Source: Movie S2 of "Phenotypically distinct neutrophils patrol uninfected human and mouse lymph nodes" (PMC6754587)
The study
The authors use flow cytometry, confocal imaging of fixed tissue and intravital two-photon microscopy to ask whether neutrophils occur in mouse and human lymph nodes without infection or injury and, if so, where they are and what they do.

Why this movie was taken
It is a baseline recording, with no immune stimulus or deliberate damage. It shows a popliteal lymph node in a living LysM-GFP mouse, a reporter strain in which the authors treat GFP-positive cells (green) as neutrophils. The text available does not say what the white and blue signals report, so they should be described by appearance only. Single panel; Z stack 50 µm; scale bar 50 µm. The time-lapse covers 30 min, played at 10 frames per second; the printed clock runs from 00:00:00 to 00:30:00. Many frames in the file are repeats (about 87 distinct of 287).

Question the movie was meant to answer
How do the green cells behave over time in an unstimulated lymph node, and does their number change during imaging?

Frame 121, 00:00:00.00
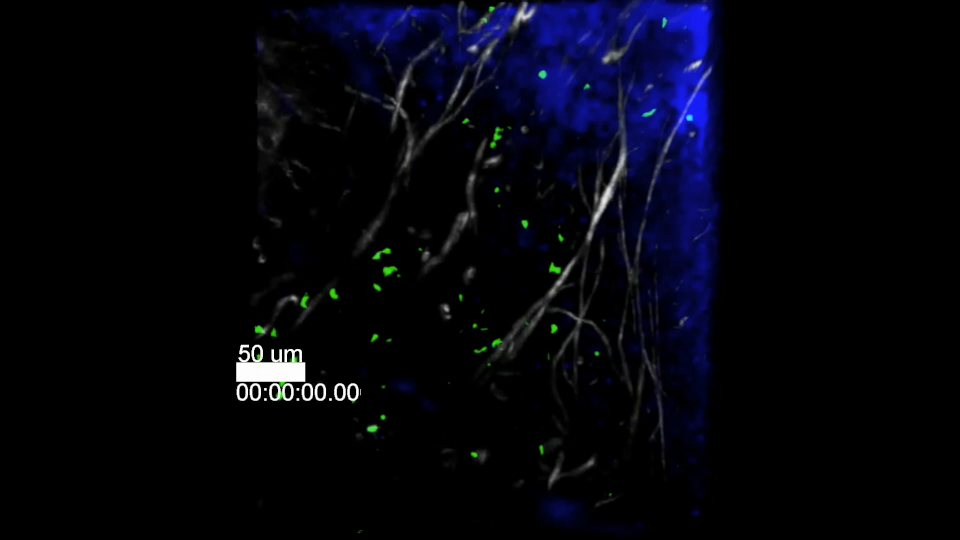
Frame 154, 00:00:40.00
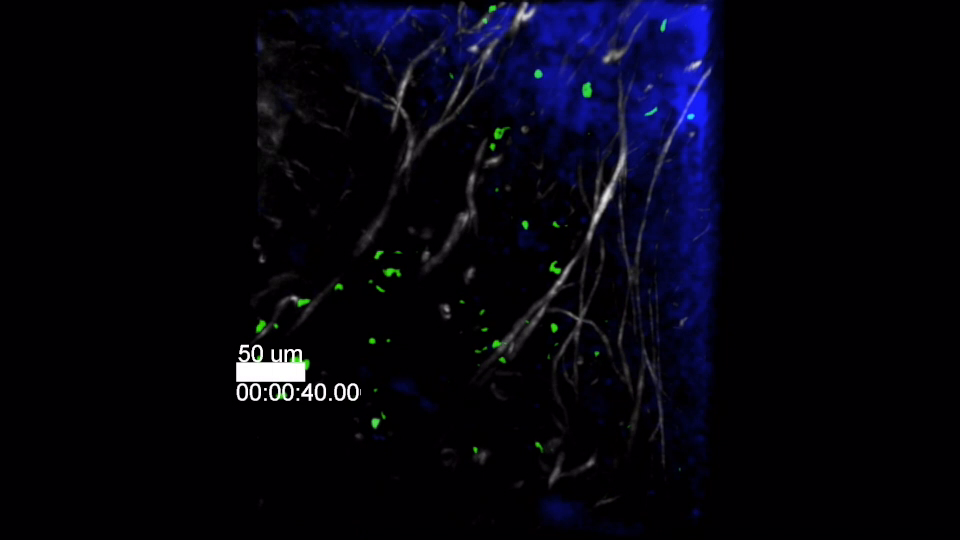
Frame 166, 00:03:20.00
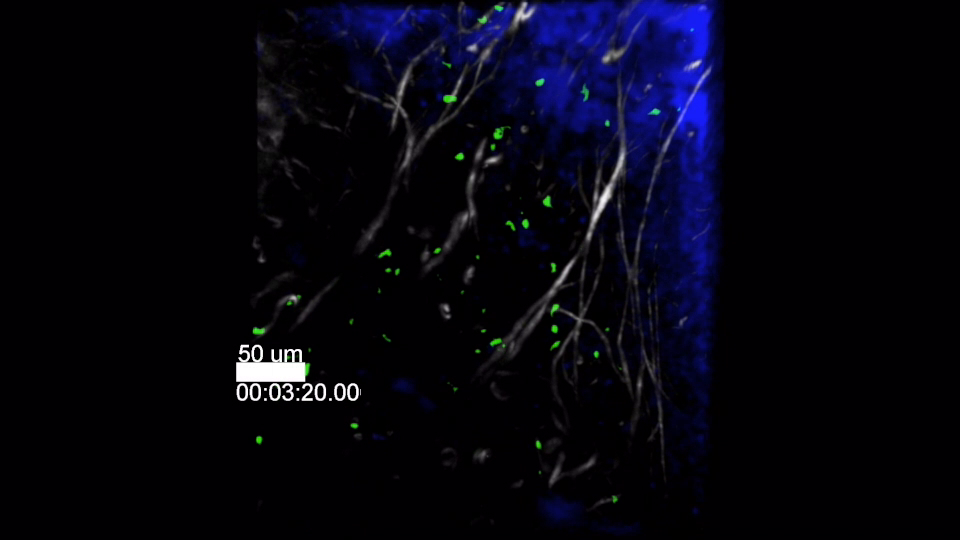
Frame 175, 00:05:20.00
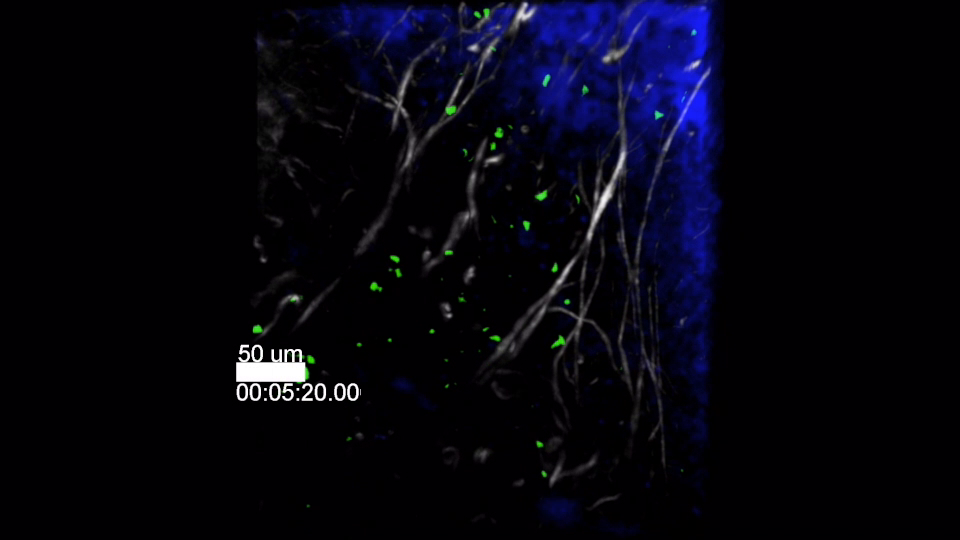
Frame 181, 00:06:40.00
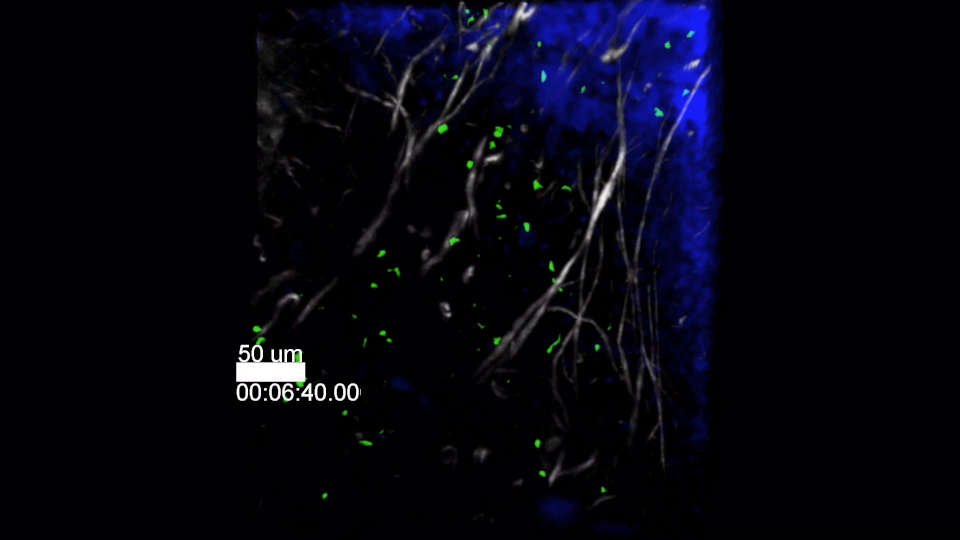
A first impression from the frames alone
GFP-positive cells in the tracer-rich zone are confined to small territories, adding parked sites the notes did not list. Seen: one body stays within roughly 12 µm from 00:00 to about 19:20 while reshaping. Another sits almost fixed in the brightest tracer from about 10:00 to 21:20. Two more sites, on and beside the vertical strand, are occupied at nearly every sampled time from about 16:00–18:00 to 30:00. In the central corridor most bodies change place between samples. Inference: motility may depend on the niche, with adherent or perivascular neutrophils, or LysM-positive macrophages, in the tracer zone and patrolling cells outside it. Established: LysM-GFP is not exclusive to neutrophils. Identity across samples is inferred from position.

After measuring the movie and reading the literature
Parked green cells occur inside and outside tracer
In a resting mouse lymph node some neutrophil-reporter cells stay put for 10-30 minutes in the blood-tracer-rich corner, but cells park outside it too (9 of 14 such tracks), and the movie is too small to show whether parking is more frequent in the corner.

The reader proposed that GFP-positive cells in the Qtracker-rich corner of a resting lymph node hold small territories while cells elsewhere patrol. The decisive tests, 3D tracks with depth control and markers for neutrophils, macrophages and vessel walls, cannot be run on this projected movie.

After removing repeats (46 time points, 40 s apart) and correcting slight drift, I tracked every body. All four named sites are real. One body left of the far strand is present at 46 of 46 time points, reshaping within 14 µm to 19:20 and 21 µm overall. Another in the brightest tracer stays within 2.4 µm from 8:40 to 22:40. The two on and beside the vertical strand hold within 6-8 µm from about 16 min to the end.

Confinement is not exclusive to the zone. Of 14 tracks parked for about 10 min or more, nine are outside, three of them for the whole recording, and one tracer-zone track wanders nearly 49 µm. Counts alone mislead, though, because the zone is small. As a rate, 5 of 21 tracks park inside and 9 of 76 outside (p=0.18). The direction favours the reader in all 12 settings tried, but no Fisher p is below 0.115. Speeds are lower inside (2.8 vs 4.4 µm/min, p=0.42), reaching p<0.05 in 4 of 16 settings, all with the strictest mask; power for a 20% slowing is only 0.31. Persistence in place does not differ at 2 or 9 min when whole tracks are permuted (p=0.29, 0.70).

In Movie S3 transferred neutrophils also park, in tracer and outside it. A weak excess at a low mask (13 of 40 vs 25 of 138, p=0.078) is gone at a higher mask (4 of 21 vs 34 of 157) and in the interior.

So niche-dependent motility is not supported, nor excluded as a modest effect. A mix of crawling and pausing cells is enough. At the brightest-tracer site a body lies nearby before and the spot is empty later, which fits a temporary stop; that is inference. Macrophages at the longest-held sites and adhesion to vessels remain untested.

The paper reports random crawling at a mean of 5.8 µm/min. Fig. 2G includes tracks near 1 µm/min, and Fig. 2F has compact and long tracks over tracer; Figs. 3, S2 and S7 do not compare zones. Arrested and patrolling neutrophils are described in the vaccinated popliteal node of the same reporter (PMC6881817). Little is left as new, and I rate it low.

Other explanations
1. Modestly higher parking or slowing in tracer (about 15%): for, 5/21 vs 9/76 tracks, lower medians, S3 at the lower mask; against, no Fisher test in the main movie below 0.115, disappears in S3 at the higher mask and in its interior, one field per movie.
2. LysM+ macrophages at the longest-held sites (about 15-20% for at least one): for, whole-movie residence; against, compact reshaping bodies, and parking in transferred neutrophils. No marker, so untestable.
3. Perivascular adhesion: blue is labelled "Qtracker (HEV)" but appears as a diffuse mottled block without a resolved vessel wall; the paper puts 75-82% of neutrophils in interstitium. Fig. 3D shows tube-like Qtracker vessels elsewhere. Untestable here.
4. Successive cells at one site, or a projection effect: steps never exceed 5.3 µm at the four sites, against frequent swaps; depth motion is invisible.
5. Fixed-pattern artefact: unlikely, since bodies reshape and three of four sites start, or start and stop, being occupied.

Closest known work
Nearest: PMC6881817 (opened), two-photon of LysM-GFP popliteal node, with arrested, patrolling, directed, flowing and swarming actions from 500 s tracklets and one cell switching between slow and fast. Same: arrested and patrolling neutrophils together; differs: after influenza vaccination. Left as new: only that such stops of 10-30 min are visible at baseline, which the source speed plot already implies.
PMC6754587 (opened; source): same cells, slow tracks inside the speed plot, no zone comparison.
PMC8231499 (opened): lymph-delivered neutrophils highly motile in medulla of resting node; no parked sites in the passages read.
PMC7683517 (opened): review of steady-state LN neutrophils. Bogoslowski 2020, cited there, was searched for, not found and not opened.

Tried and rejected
Checked: title card, repeated frames, drift, link distance and gap (8 settings by 2 masks), whole-track and sliding-window parking at 3 masks, Fisher, area-share and body-time-share tests, track-permuted persistence, S3 split into rim and interior. Measurements against my reading: parked fraction nominally higher inside in all 12 main settings; speed p<0.05 in 4 of 16; very tight tracks (rg<2.5 µm) hold 0.27-0.30 of body-time inside vs 0.11-0.12 outside at masks 30 and 60 (4-5 vs 6-7 tracks); S3 lower mask p=0.05-0.08, rim half p=0.047. None corrected for multiple testing. My earlier claim of "as many or more outside" compared raw counts and is withdrawn.

